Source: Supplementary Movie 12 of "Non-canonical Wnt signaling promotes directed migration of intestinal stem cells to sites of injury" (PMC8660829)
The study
The authors image live, whole-mount intestines of adult female Drosophila ex vivo to follow intestinal stem cells (ISCs) after tissue damage, and test which signalling and cytoskeletal proteins affect their behaviour.

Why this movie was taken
It is one of a set of gene knockdowns. RNAi against Dsh (Disheveled, a Wnt pathway component) and a cytoplasmic fluorescent protein (described as GFP) were expressed in ISCs for four days. The fly was fed the gut-damaging bacterium Ecc15 for 16 hours, then the intestine was dissected and the posterior midgut (R4 region) imaged by confocal microscopy. Single panel, greyscale: bright shapes are cells expressing the fluorescent protein. Coloured dots and lines are tracks added by the authors, one per tracked cell, placed at the edge of a protrusion or, if a cell made none, at the most distal part of the cell cortex. One frame every 10 min, 15 frames; printed clock (hours:minutes:seconds) runs from 00:00:00 to 02:20:00. Field 81 x 81 µm; no scale bar.

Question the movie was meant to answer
How do the shape and position of ISCs with reduced Dsh behave over time in an infected intestine?

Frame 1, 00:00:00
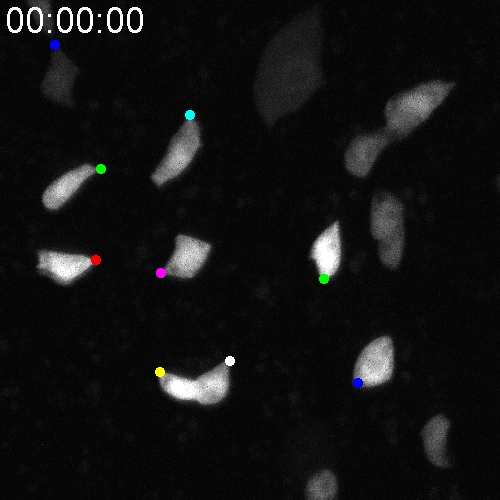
The posterior midgut is an epithelium of large absorptive enterocytes, with small intestinal stem cells (ISCs) wedged at its base against the basement membrane and visceral muscle. ISCs normally divide to replace lost cells, yielding enteroblasts that mature into enterocytes or, through a separate route, hormone-secreting cells. Ecc15 kills enterocytes, and stress and cytokine signals from the damaged gut then drive ISCs to proliferate. The experiment asks whether ISCs depleted of Dsh, which relays Wnt signals both to β-catenin and to the planar polarity branch that controls actin and Rho-family GTPases, can still extend protrusions and move.

Sixteen hours into infection, the labelled cells sit scattered, mostly singly, in a dark field that unlabelled enterocytes presumably fill. Most are compact, about 10 µm long, and oval, wedge-shaped or angular. Some taper to a short point, but none carries a long, thin protrusion. Several touch in pairs, possibly siblings from recent divisions. The dimmer cells, especially a faint one roughly 20 µm long, are probably differentiating daughters retaining diluted fluorescent protein, although depth could also dim them. One frame cannot show motility, and the short processes cannot be blamed on Dsh loss without a control gut.

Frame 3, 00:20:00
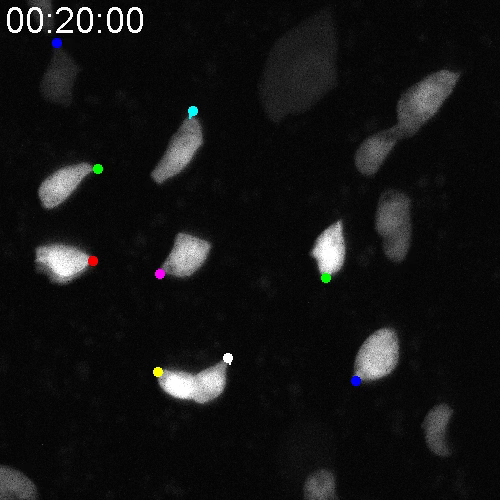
The Dsh-depleted ISCs stay essentially in place over these 20 minutes. None sends out a long process, and the tracked tips shift by less than about 1 µm, with short tapers persisting where they were. The cells toward one side of the field move together by 1–2 µm, dim and bright alike, while those opposite barely move or shift slightly the other way. That shared pattern suggests the gut wall is stretching or relaxing, perhaps through its muscle, and carrying the cells along rather than each one crawling.

Mainly in the second ten minutes, several bright ISCs look broader, and the wedge-shaped one gains a dimmer fringe along its uneven margin. This could be cortical remodelling, but a labelled cell appears at the field's edge over the same interval, so a change in the tissue depth being imaged is at least as likely. The touching pairs remain together, and no cell divides. Twenty minutes is too short to call these ISCs immobile.

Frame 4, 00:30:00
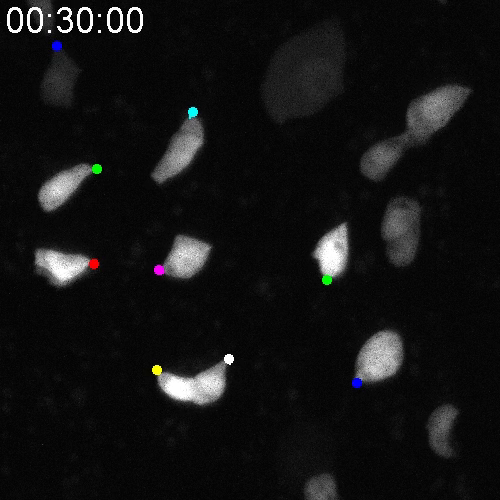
The gut wall, rather than the Dsh-depleted ISCs themselves, seems to account for most of the movement here. Displacement is graded across the tissue: the cell at the far end of the necked pair shifts about 3 µm and the cells near it 1–2 µm, while ISCs on the opposite side barely move. The necked pair turns slightly but keeps its spacing and narrow connection, as expected if the sheet is carrying both cells. The large dim cell, probably a differentiating daughter, moves with its neighbours, so this is not ISC-specific crawling. Muscle relaxation or settling of the dissected gut could do this.

The wedge-shaped ISC loses its recent breadth as one margin becomes concave. Because a labelled cell at the field's edge also disappears, a shift in imaged depth remains as plausible as cortical retraction. Tracked tips move less than 1 µm, and no ISC extends a long protrusion or divides.

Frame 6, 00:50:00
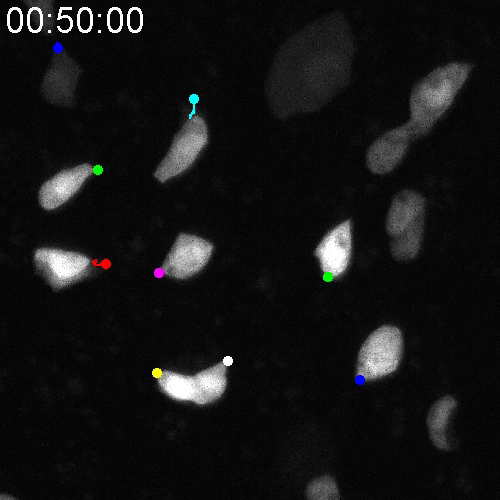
Two Dsh-depleted ISCs may now be probing their surroundings with short processes. In the second ten minutes the tracked tip of the wedge-shaped ISC advances about 2 µm, with a faint extension ahead of its bright body, and that of the slanted elongated ISC advances about as far, though its process is barely visible. Both cell bodies stay almost in place, so this would be local, probably actin-driven extension rather than migration, and it suggests that the knockdown does not abolish protrusion altogether.

Caution is needed: the wedge-shaped ISC also broadens again just as a labelled cell reappears at the field's edge. That repeated pairing strengthens the earlier suspicion of a depth shift, which could also expose processes already present.

The gut wall keeps deforming, mostly in the same ten minutes: the necked pair's far tip shifts nearly 4 µm while its neighbours, including the large dim cell, move 1–2 µm the same way. The other tracked tips barely move, and no cell divides.

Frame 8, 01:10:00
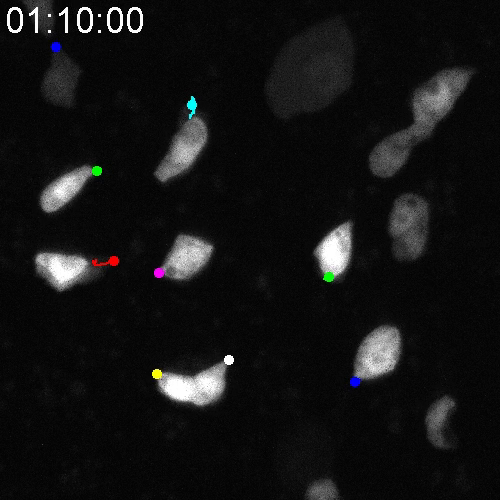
The wedge-shaped Dsh-depleted ISC keeps extending its short process while its body stays put. Its tracked tip advances about another 1.3 µm, more in the first ten minutes than the second, and now lies roughly 3 µm beyond its starting point, with a dim, broad extension ahead of the bright body. The labelled cell at the field's edge has vanished again, yet this process has not shrunk. That weakens the depth-shift explanation for it and favours real outgrowth, probably driven by actin. It also suggests residual protrusive ability, though incomplete knockdown could explain that.

The slanted elongated ISC behaves differently. Its tracked tip edges forward slightly, then drops back by about 1.3 µm, but the faint signal ahead of the body recedes only about 0.3 µm. The process therefore shortens a little at most; it does not disappear, and much of the backward step may come from placing a track on so dim an edge.

The oval ISC shifts by less than 1 µm, tip and body together. The other ISCs hold position, and the necked pair and large dim cell drift only slightly. No cell divides.

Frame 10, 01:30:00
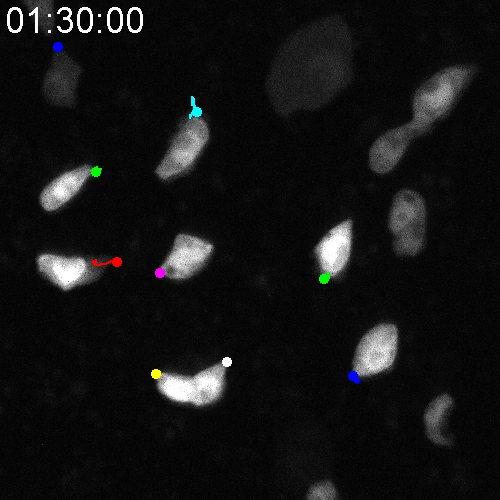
The slanted Dsh-depleted ISC draws its probe back only partly. Its tracked tip pulls back about 1.3 µm, mostly in the second ten minutes, toward the rounded end of a body that has barely moved. The faint fringe ahead of that end recedes only about 0.2–0.3 µm and is still present, so the process probably shortens without being lost, and it has not pulled the cell along.

The wedge-shaped ISC's extension persists but has nearly stalled: its tip gains about 0.7 µm, then slips slightly back. Its brightest region shifts about 0.7 µm toward the process and the opposite end follows by roughly 0.3 µm, while the adjacent ISCs hold still. The cell could be redistributing cytoplasm or just beginning to creep after its process; so small a step cannot separate these.

The angular ISC now has a distinct dark spot near its tracked corner, perhaps a vacuole. The oval ISC shifts by less than 1 µm, tip and body together, probably carried by the gut wall. The necked pair's bridge looks slightly slimmer, perhaps from stretch or focus, but stays continuous. No cell divides.

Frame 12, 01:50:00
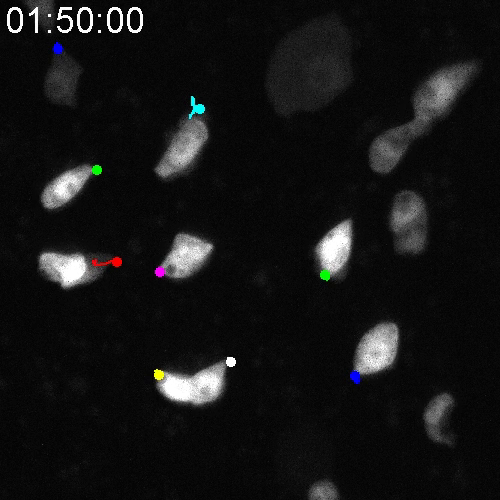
The Dsh-depleted ISCs remain largely anchored, and even the most active one has stopped advancing its process. The wedge-shaped ISC's tracked tip does not measurably move over these 20 minutes, yet its dim extension is still there. Its brightest region shifts about another 0.5 µm toward that extension and the rear edge follows by about 0.3 µm. Cytoplasm may be redistributing or the cell changing thickness, but because the rear moves the same way again, very slow creeping of the body is also possible.

The slanted ISC's tip edges outward again by about 0.7 µm, mostly in the second ten minutes, with faint signal still ahead of a nearly stationary body. This end may be fluctuating around a short process, though the step is close to tracking error.

The outer tip of the necked pair shifts about 1 µm while its partner stays put, and the pair lengthens by nearly as much, suggesting local stretch or extension. Its bridge looks slightly broader again, so the earlier slimming was not progressive separation. Other tracked tips move less than 1 µm, and no cell divides.

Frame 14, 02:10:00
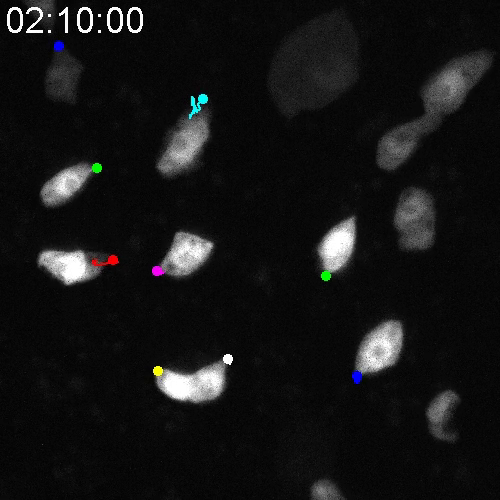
The slanted Dsh-depleted ISC pushes its short process out again. Its tracked tip advances about 0.7 µm and then 1.4 µm, slightly beyond its earlier furthest reach, and the dim signal ahead of the bright body now extends about 1.2 µm farther. The body moves about 0.6 µm the same way, so roughly half of that gain is carried by the cell or the tissue and the rest is probably renewed, actin-driven extension. However, the cell's margins soften along both flanks as well, so a focus change may contribute.

The wedge-shaped ISC holds its tip for ten minutes, then withdraws about 0.7 µm while its rear stays fixed. Its process persists but no longer gains ground.

The gut wall deforms again, mainly in the second ten minutes. The necked pair's outer tip shifts nearly 3 µm, its inner cell and dim neighbour just over 1 µm, and nearby bright ISCs less than 1 µm in the same direction. The pair itself lengthens from about 23.5 to 25 µm. The graded displacement of several cells makes tissue stretch the likelier cause, though the outer cell could also be elongating. The pair stays connected, and no cell divides.

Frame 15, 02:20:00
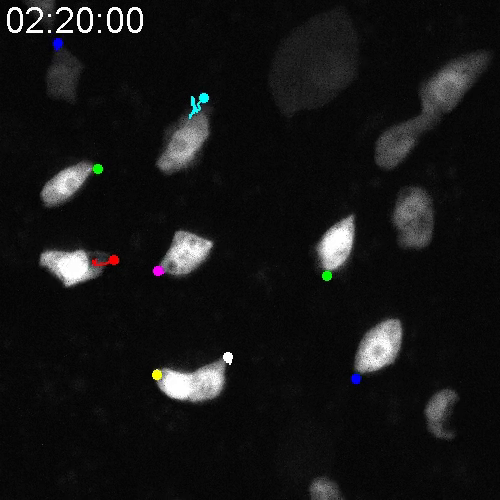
The Dsh-depleted ISCs end the recording almost where they began: in these last ten minutes no tracked tip moves more than about 0.7 µm, and no cell divides. The slanted ISC holds its short process without clearly extending it. The wedge-shaped ISC's tip also stays put, nearly 3 µm beyond its start, but its extension looks dimmer and more sharply set off from the bright cell mass. Cytoplasm may have drawn back or the extension thinned, though a small focus change could do the same. The gut wall is quieter, with the necked pair and its dim neighbour drifting about 0.5 µm or less.

Over 140 minutes, two ISCs made short processes, one lasting and one lengthening in two steps. Neither body travelled far: the wedge-shaped ISC's centre crept about 1.3 µm relative to its neighbours, mostly after 01:10, and the slanted ISC's moved about 2 µm, much of it possibly tissue drift. Dsh loss therefore did not abolish cortical activity here, perhaps because knockdown was incomplete. In the study's infected control movie, ISC nuclei move roughly 5–13 µm in 160 minutes, so the near-stillness here fits a role for Wnt–Dsh signalling in migration, although two guts cannot prove it.

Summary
In the adult midgut, ISCs at the epithelial base divide and supply new cells when infection kills enterocytes. Here, Dsh-depleted ISCs were imaged after 16 hours of Ecc15 exposure. They remained compact and scattered for 140 minutes; none divided or made a long process. Mitoses in the living midgut last 30–60 minutes (PMC6277200), so frames ten minutes apart should have caught one.

Two showed local activity. The wedge-shaped ISC extended a short process between 00:40 and 01:20, reaching about 3.5 µm beyond its start, and kept most of it to the end, while its body crept about 1.3 µm relative to its neighbours, mostly after 01:10. The slanted ISC's tracked tip advanced by 00:50, dropped back by 01:30 and advanced again by 02:10. Its dim process shrank much less than the track did, so it lengthened in two steps rather than fully extending and retracting. Its body ended nearly 2 µm from its start, but stretching tissue nearby could explain much of this.

The largest displacements belonged to the gut wall. Several dim cells shifted about 4 µm, and the necked pair's outer tip about 7 µm, while ISCs on the opposite side moved little. Muscle relaxation or settling of the dissected gut probably carried them.

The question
The movie answers the descriptive question partly. Infected ISCs expressing Dsh RNAi mostly held their shape and position: between 00:00 and 02:20, most tracked tips ended within about 1 µm of their start. The exceptions were the wedge-shaped ISC's persistent process (01:10, 01:50) and the slanted ISC's short, fluctuating one (01:00, 02:20). Neither produced migration clearly beyond creeping and tissue drift.

Against the study's other movies this is little movement. In its infected control, ISC nuclei travel roughly 5–13 µm in 160 minutes; in its uninfected gut they move about 3 µm or less, close to what the ISCs do here. This supports Dsh being needed for normal migration after infection. It does not prove it: the controls follow nuclei rather than cell edges, each is one gut, knockdown is not measured and depth information is limited. Slow migration beyond 140 minutes would also be missed.

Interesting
First, some ISCs develop internal gaps in the fluorescent signal: a dark spot near the tracked corner of the angular ISC (emerging around 01:00, distinct from 01:20) and a ring in the lower oval ISC (emerging around 01:10, clearest at 02:20). These could be vacuoles, nuclear boundaries or stress from ex vivo culture. I am moderately sure the gaps are real, but unsure of their identity. Nuclear, lysosomal and membrane markers in z-stacks would help.

Second, the necked pair keeps a labelled bridge throughout, although the pair lengthens from about 22 to 25 µm. It could be a delayed cytokinetic connection between siblings or a contact between cell processes. Continuity looks convincing; shared cytoplasm is unproven. Photobleaching one cell and labelling the midbody would distinguish these.

Third, most cells, including the large dim one, gain about 15–25% in outlined area by 00:50 with little change in brightness. Because the gain is shared, gut wall stretch, swelling or a focus change is likelier than ISC spreading. The dim crescent-shaped cell is an exception: it becomes more concave until about 02:00 without enlarging, perhaps bending around an unlabelled neighbour. I have low confidence in either cause; a membrane marker with three-dimensional imaging would test them.

